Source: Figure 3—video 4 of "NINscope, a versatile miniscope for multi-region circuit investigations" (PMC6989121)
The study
The authors built a light, open-source head-mounted fluorescence microscope with an accelerometer and an LED driver for optogenetics, and tested it in unrestrained mice in several brain regions.

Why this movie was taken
It demonstrates recording from two regions at once. One C57BL/6 mouse wears two miniscopes in its home cage. Virus delivered the calcium sensor GCaMP6f (brighter when calcium rises) to Purkinje cells of cerebellar lobule VI and to neurons of motor cortex. Left column: motion-corrected miniscope images in grey (top cerebellum, middle cortex) and webcam view (bottom). Next column: demixed signals, computed activity of segmented cells (top cerebellum, blue; below cortex, orange). Right: deconvolved calcium traces of a subset of cells, cerebellum blue and cortex ochre; the thin vertical grey lines are not explained, but may mark the current time. Acquired at 30 Hz, shown at 3x speed. No clock or scale bar; a full miniscope field is about 786 by 502 µm.

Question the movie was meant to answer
How does calcium activity in each of the two regions vary over time, and how does it relate to the other region and to the animal's behaviour?

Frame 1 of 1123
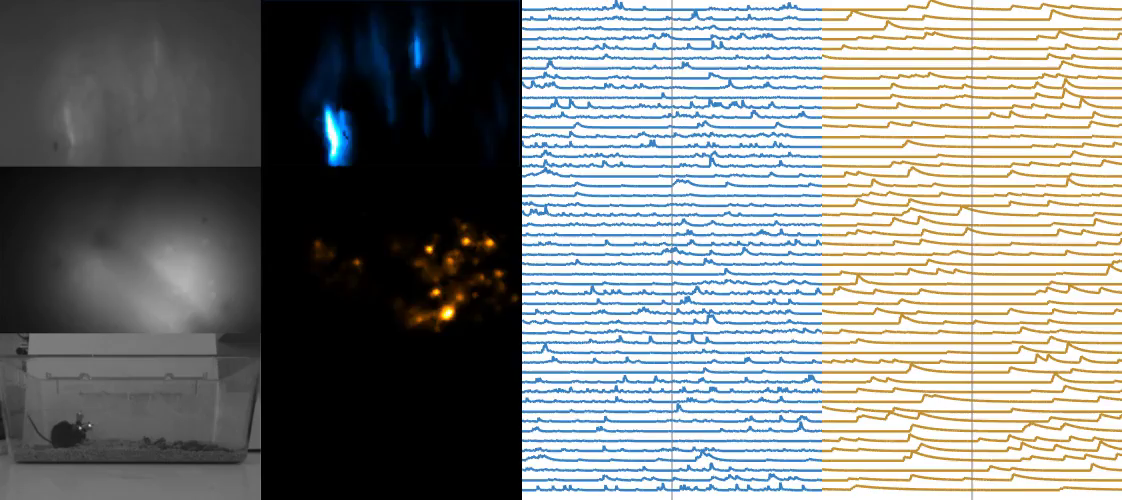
Two linked motor regions are being read out in one freely moving mouse: Purkinje cells of cerebellar lobule VI and neurons of motor cortex, both reporting intracellular calcium through GCaMP6f. Purkinje dendrites are flat, parasagittally aligned sheets, so from the surface they appear as long, parallel strips, whereas the cortical neurons appear as compact spots, probably cell bodies. In other work, large Purkinje dendritic transients mostly reflect climbing-fibre input from the inferior olive, often shared by neighbouring dendrites. Cortical transients mainly follow bursts of action potentials. Cortex reaches the cerebellum through the pons and the olivary pathway, and the cerebellar nuclei reach cortex through the thalamus, so the experiment asks whether the two populations co-vary with each other and with behaviour.

At this moment activity is patchy in both regions. One group of adjacent Purkinje strips is strongly active, a second is moderately so and the others are weak, while a scattered subset of cortical neurons is active, clustered on one side of the field. Across the traces, Purkinje events are brief and frequent; cortical events are sparser, with abrupt rises and slow decays. The mouse is on the bedding near one end of the cage; a single frame cannot show whether it is moving.

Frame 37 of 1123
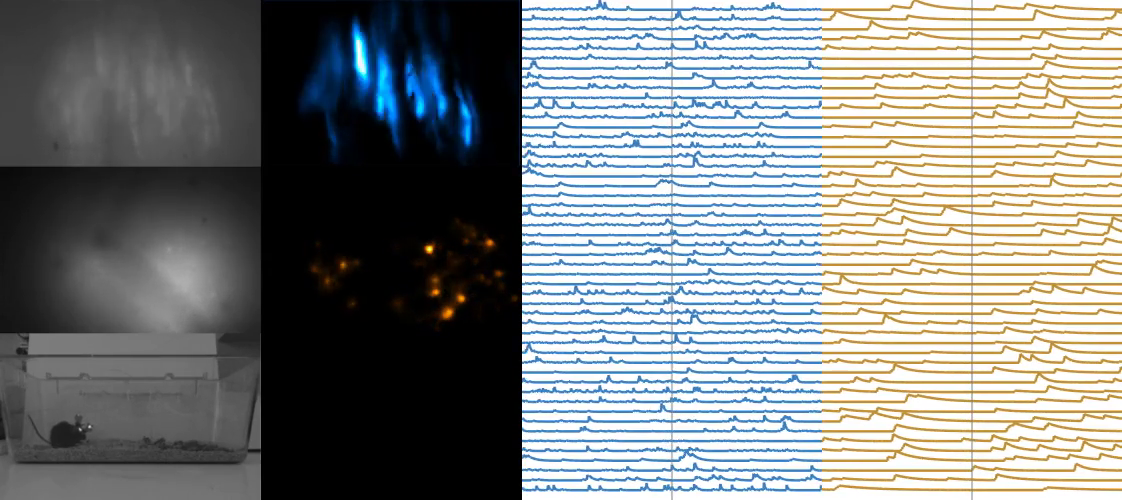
Activity in lobule VI passes from one local group of Purkinje cells to much broader sets, twice, while motor cortex changes more gradually and cell by cell. The initially dominant dendritic group stays bright at first; a strip beside it then flares abruptly and others join, giving a first surge about as large as the last one. The dominant group then fades, with a brief partial recovery. Meanwhile, a distant strip switches on and stays active, and strips between the two light up together at the end. This turnover probably reflects repeated climbing-fibre volleys reaching different groups of Purkinje cells. Co-active neighbours could share olivary input, although scattered one-photon light can exaggerate their similarity.

In cortex, one neuron brightens early and a second, near the brightest cell, follows; both then dim slowly. A small cluster on the opposite side strengthens late while the denser side weakens overall, so cortex shows no matching population-wide rise. Slow sensor decay probably carries some cortical signal beyond the spiking.

The mouse stays at the same spot and hardly moves, so broad cerebellar recruitment does not require locomotion; posture or small head and limb movements could still contribute.

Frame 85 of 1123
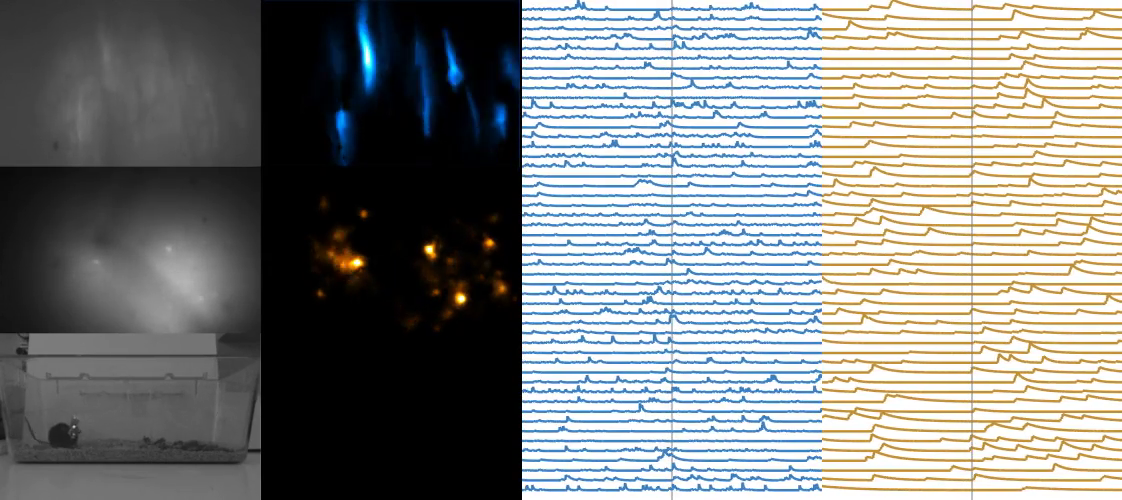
Motor cortex now shows the coordinated rise missing from the earlier interval, while lobule VI has returned to sparse, changing groups. The broad Purkinje activation breaks up first: one central group stays bright, then a strip at the edge of the active area switches on and persists while others come and go. This again fits successive climbing-fibre volleys reaching different cells.

Cortical signals decline at first, broken by small steps in a few neurons of the sparser cluster, then of the denser one, and later by one peripheral neuron. Then, late and abruptly, several neurons in both clusters rise together, the sparser cluster most strongly, with some cells now visible even in the unprocessed image. Many cortical traces step up at the vertical line, supporting its reading as the current time. Such a rise probably reflects near-synchronous spike bursts.

The mouse changes posture over the same last frames, with its head and body turned from their earlier side-on orientation, so the cortical burst may relate to that movement. Lobule VI gains a few different strips but no matching population surge. One coincidence cannot establish cause or which came first.

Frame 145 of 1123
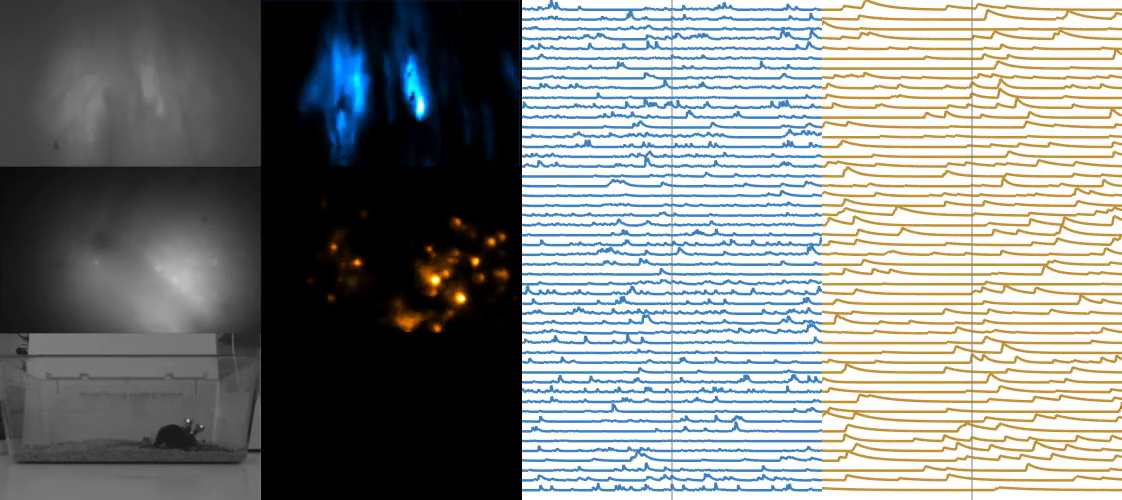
The turn seen last time becomes a walk across the cage, and lobule VI joins the motor cortex burst as the animal sets off. With the first forward movement, Purkinje cells are recruited across most of the field and their summed signal more than doubles, the broad response that was missing at the turn. It fades while the mouse is still walking and is near its lowest in the mid-cage pause, so it marks departure rather than continued walking. A smaller rise accompanies the next start, and two groups of neighbouring dendrites become strongly active by the end. This fits climbing-fibre volleys linked to movement onset or its sensory consequences, but the broad activation seen earlier in a stationary mouse shows that walking is not required.

In motor cortex, the cluster that carried the burst keeps rising, peaks during the Purkinje surge and then decays, while neurons in the other cluster step up near the end of the first walk. They weaken through the pause, then rise again with additional neighbours late in the second walk. Different ensembles may serve successive movement phases, though slow GCaMP6f decay blurs when spiking stops. The cortical burst began a few frames before the Purkinje surge, but two walking bouts are too few to establish coupling between the regions.

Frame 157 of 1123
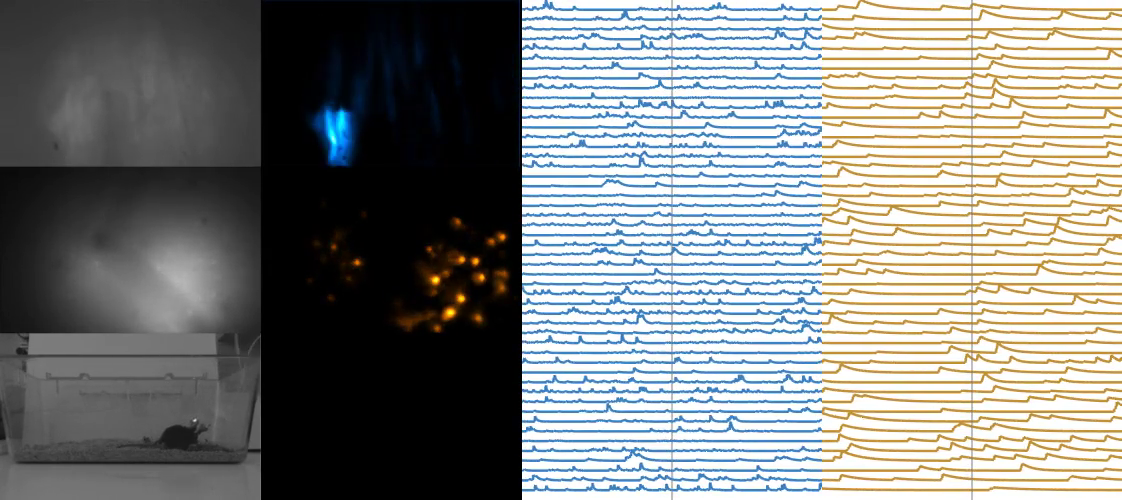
Lobule VI drops its movement-associated activity and then fires again in only one small set of Purkinje cells, while motor cortex holds much of its ensemble. Both dendritic groups that were bright during the second walk fade steadily to a low level. Then one compact bundle of adjacent strips, a subset of the larger fading group, rises abruptly and alone. A fresh climbing-fibre volley confined to a few neighbouring cells probably explains this, since leftover calcium could only decline.

In cortex, one neuron near the field edge brightens early and stays bright, while a neighbouring diffuse patch and several established cells dim slowly. With the same sensor in both regions, the faster cerebellar fall suggests briefer dendritic calcium events, although the demixing model may smooth the cortical decay.

The mouse barely advances but lengthens its body and changes head posture. The general cerebellar fall resembles that of the mid-cage pause; the late local event has no cortical counterpart and no clear locomotor trigger.

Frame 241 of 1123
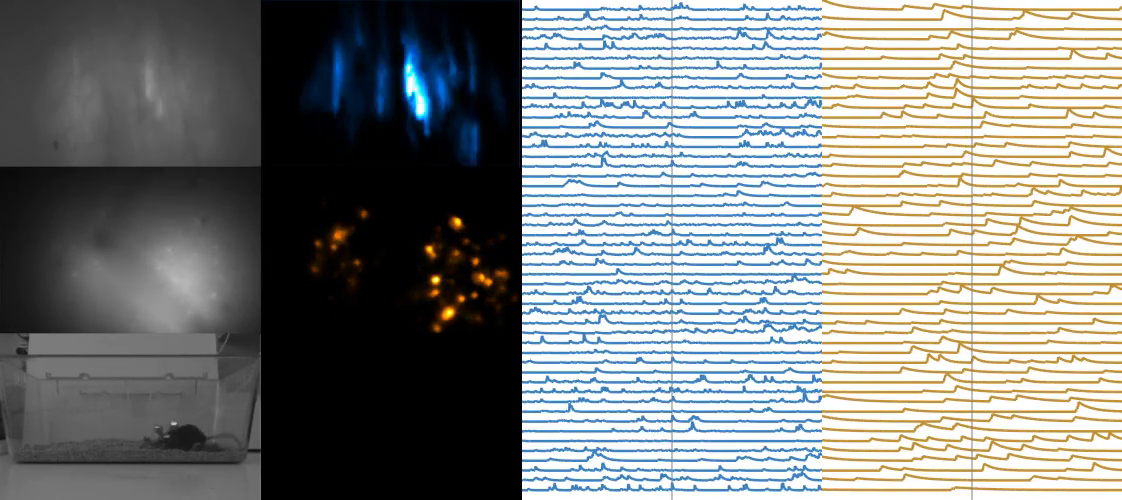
Motor cortex is recruited as the mouse advances to the end wall and again as it turns, then declines as the animal heads back, while lobule VI keeps switching between Purkinje groups. The first cortical rise starts in a few neurons of both clusters and spreads through much of the denser one. After partial decay, a second, overlapping set steps up as the body turns. This modestly strengthens the earlier link between turning and cortical activity, but decline during the return argues against cortex simply following locomotion. One small patch in the sparser cluster still brightens late, so the decline is not uniform.

In lobule VI, the isolated dendritic bundle brightens further and is joined by a central and an edge strip, then fades as other groups alternate. Many strips flicker up together during the turn, doubling the summed signal for only a few frames. The central strip goes quiet and later fires strongly again during the return, probably from renewed climbing-fibre input. No sustained Purkinje surge matches either cortical rise, so any coupling probably involves brief events or subsets of cells rather than whole populations.

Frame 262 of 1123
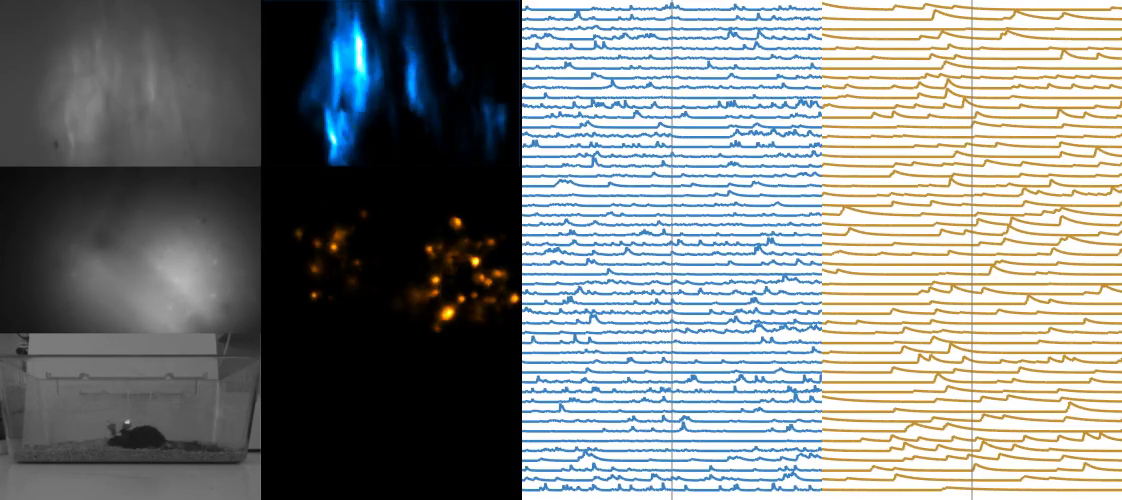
Lobule VI shifts its strongest activity from the central Purkinje strips to a group on the far side of the field, while motor cortex mostly holds its ensemble as the mouse keeps walking back toward mid-cage. The central strip first recruits its neighbours for a moment, a surge in its own right, and then fades; weaker strips then alternate without any group dominating. Late on, a compact dendritic bundle switches on, and strips lying along the same parasagittal band join it abruptly, bright enough to show in the unprocessed image. In other work, neighbouring Purkinje dendrites in such bands are most often co-activated by their climbing fibres [PMC4158287], so a volley of clustered climbing-fibre activity is probable, though scattered light may widen the group.

In cortex, one neuron in the denser cluster brightens partway and stays bright, a cell at the field edge follows, and two small peripheral spots in the sparser cluster appear late. Most others change little.

Both Purkinje surges come during ongoing walking with only these few cortical additions, which again points to local recruitment rather than coupled population bursts. A specific step or head movement could be the trigger, but the webcam cannot resolve it.

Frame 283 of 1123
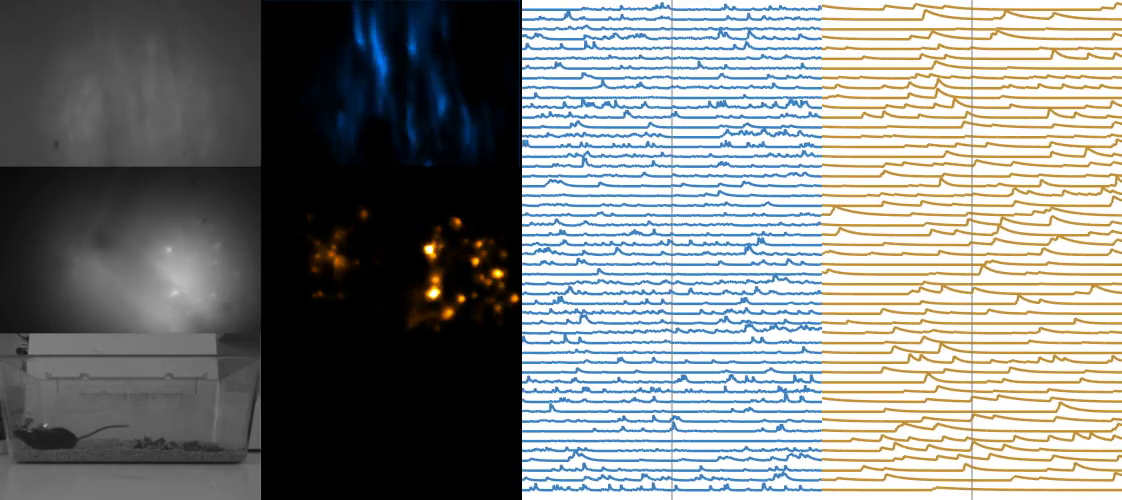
Lobule VI comes down from its surge while the mouse walks on, and motor cortex then recruits a small ensemble as the animal reaches the end of the cage. The Purkinje group fades sharply at first, leaving its compact bundle to outlast the strips beside it. A central strip brightens briefly, and weak strips then alternate, with a different one strengthening by the end. Falling during continued walking argues against the surge being a sustained locomotor signal; a brief climbing-fibre volley followed by calcium clearance is more likely.

In cortex, a diffuse patch in the sparser cluster rises during the walk. As the mouse slows at the end, a neuron on the inner edge of the denser cluster steps up, followed by a second nearby, both bright enough to show in the unprocessed image. Most other cells change little. These neurons may be engaged by stopping, head movement or contact with the wall, but one arrival cannot separate these. Cerebellar activity stays modest meanwhile, so the regions again do not rise together.

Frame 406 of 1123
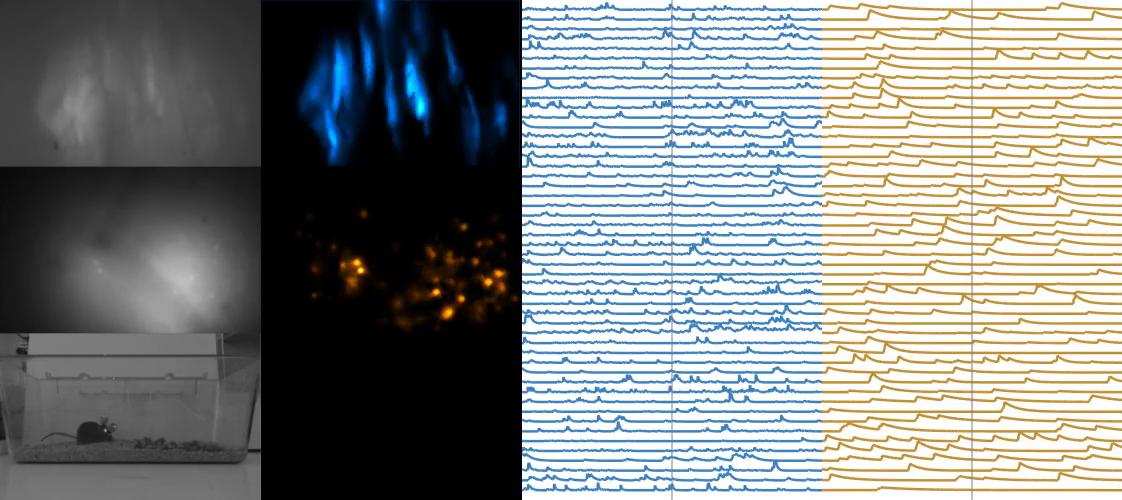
Lobule VI falls to its lowest level so far as the mouse rears near the end wall and then builds broad Purkinje responses around its departure, while motor cortex changes ensembles. During the turn away from the wall, a few strips brighten briefly, and one central strip then dominates in a crouch. Nearly all strips go quiet as the animal raises itself upright on its hindlimbs. In cortex, some cells of the denser cluster join around the turn, but the main rise comes with the rear: one neuron steps up as the mouse lifts, another, already active at the turn, climbs further while it is upright, and the cluster peaks as it comes down. The rear thus engages these cells more than the turn does, without Purkinje recruitment.

The cluster then fades, and a close pair in the sparser cluster rises during the first steps away. While the mouse stands still again, Purkinje strips light up group after group; this surge begins several frames before visible movement and another follows with the next steps. Widespread climbing-fibre volleys may precede movement or follow movements too small to see. The cerebellar surges come while the denser cortical cluster is fading, suggesting different phases of behaviour rather than simultaneous population coupling; one sequence cannot establish a lag.

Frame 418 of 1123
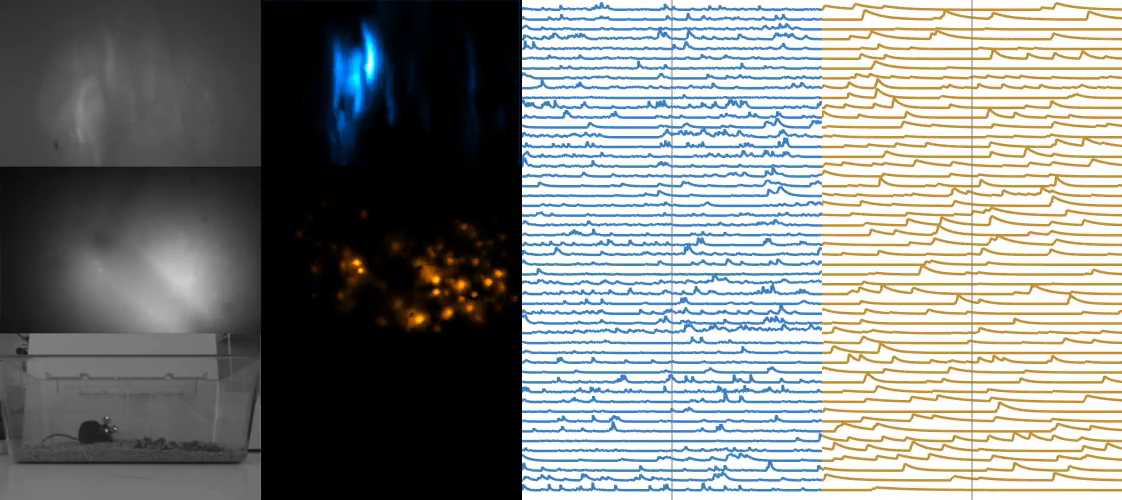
Lobule VI narrows from its broad response to one local Purkinje group just as motor cortex recruits a new ensemble. Strips on the far side fade first and are almost silent by the end. Meanwhile, part of the squared-off bundle near the other edge of the field brightens briefly, a neighbouring strip then flares, and the dendrites between them join it. Because these cells rise while most others fall, a fresh climbing-fibre volley to adjacent cells is more likely than uneven calcium clearance alone.

In cortex, a diffuse patch on the inner edge of the denser cluster steps up, then several neurons across that cluster follow, reversing its earlier fade. The close pair in the sparser cluster dims only slightly.

The mouse barely advances and makes no clear turn, so turning is not required to recruit the denser cluster; a posture or head movement remains possible. The cortical rise follows the broad cerebellar peak, but a single succession cannot show that one drives the other; both could follow a shared behavioural change.

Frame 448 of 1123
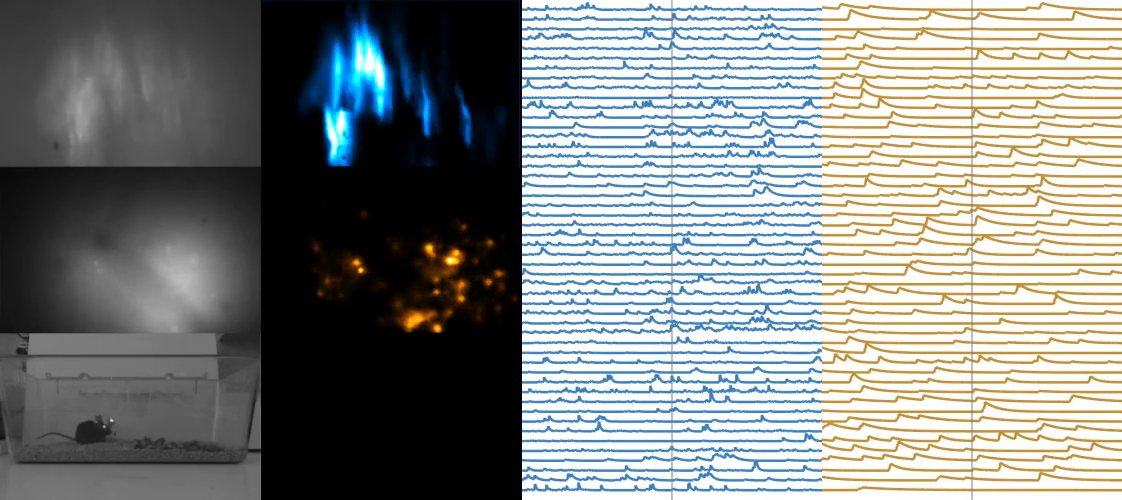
Lobule VI shrinks to one local Purkinje group and then surges broadly again, this time after motor cortex has already added new cells. The earlier group fades while a compact squared-off bundle takes over and stays bright, suggesting repeated climbing-fibre input to those cells; its straight edge is probably a segmentation effect. Two distant strips then switch on, and by the end central strips have joined them and the bundle has brightened further, clearly enough to show in the unprocessed image. Near-synchronous olivary volleys reaching separate groups probably explain this.

In cortex, a diffuse patch in the sparser cluster rises and fades, while two neurons in the denser cluster step up in succession and stay bright. A patch at the field edge strengthens late, as many other cells dim.

The mouse stays in place, so this broad Purkinje response again needs no walking, though small head or limb movements could contribute. Cortical recruitment followed the previous cerebellar peak but precedes this one, which argues against a fixed lag between the populations.

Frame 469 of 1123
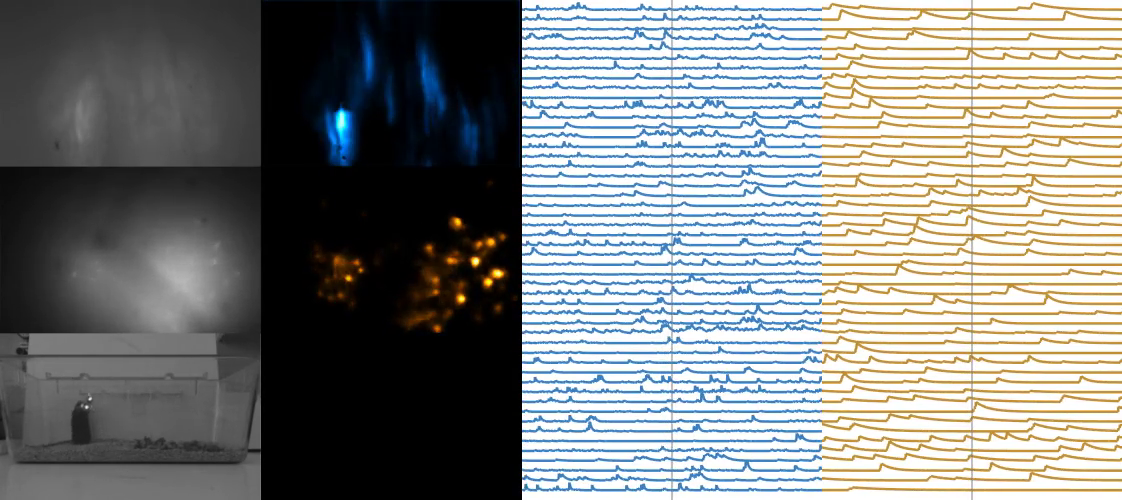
Motor cortex recruits a new ensemble as the mouse goes from crouching to rearing for a second time, while the broad Purkinje response persists through the start of this recruitment and collapses with the lift. A neuron at the margin of the denser cluster brightens first. Several cells in the sparser cluster then rise, along with a strong neuron in the denser one, all while the mouse is still low. More cells near the field edge step up as the mouse gathers itself and lifts. The earlier edge patch fades, so this is ensemble turnover rather than uniform activation. Because recruitment begins before the visible lift, some of these neurons may help prepare the posture change, though small unseen movements could also engage them.

In lobule VI, the squared-off bundle and neighbouring strips stay strongly active until the mouse gathers itself; their summed signal then halves by the time it stands upright, where part of the bundle flares again, probably from a fresh local climbing-fibre volley. The low level while upright resembles the previous rear. That rear began from a quiet lobule VI, so a preceding Purkinje surge is not required.

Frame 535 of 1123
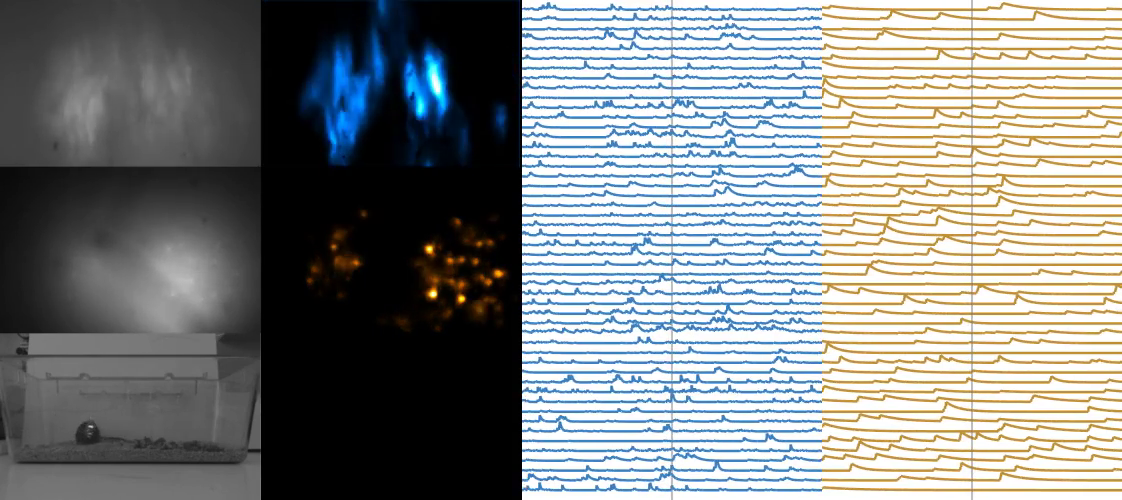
Lobule VI surges twice as the mouse drops from its rear and later turns, while motor cortex exchanges a few cells at a time. On landing, the squared-off bundle stays bright and a central strip flares; central strips and others toward both edges then join abruptly, more than doubling the summed signal just after the animal is back on all fours. This subsides, and a thin far-side strip fires while the mouse stays crouched. As it turns back, the squared-off bundle brightens again with dendrites along its band. This group widens and central strips join, a second peak once the mouse has pulled into a compact posture. Successive climbing-fibre volleys probably recruit these bands in turn, since the far side is by then nearly silent.

In cortex, one inner neuron of the denser cluster steps up at landing, others follow during the crouch, and two on its inner margin brighten around the turn. Earlier field-edge cells fade, consistent with slow sensor decay. Unlike the turns at the end walls, this one comes with sustained Purkinje recruitment and little net cortical rise, so turning alone predicts neither region's response.

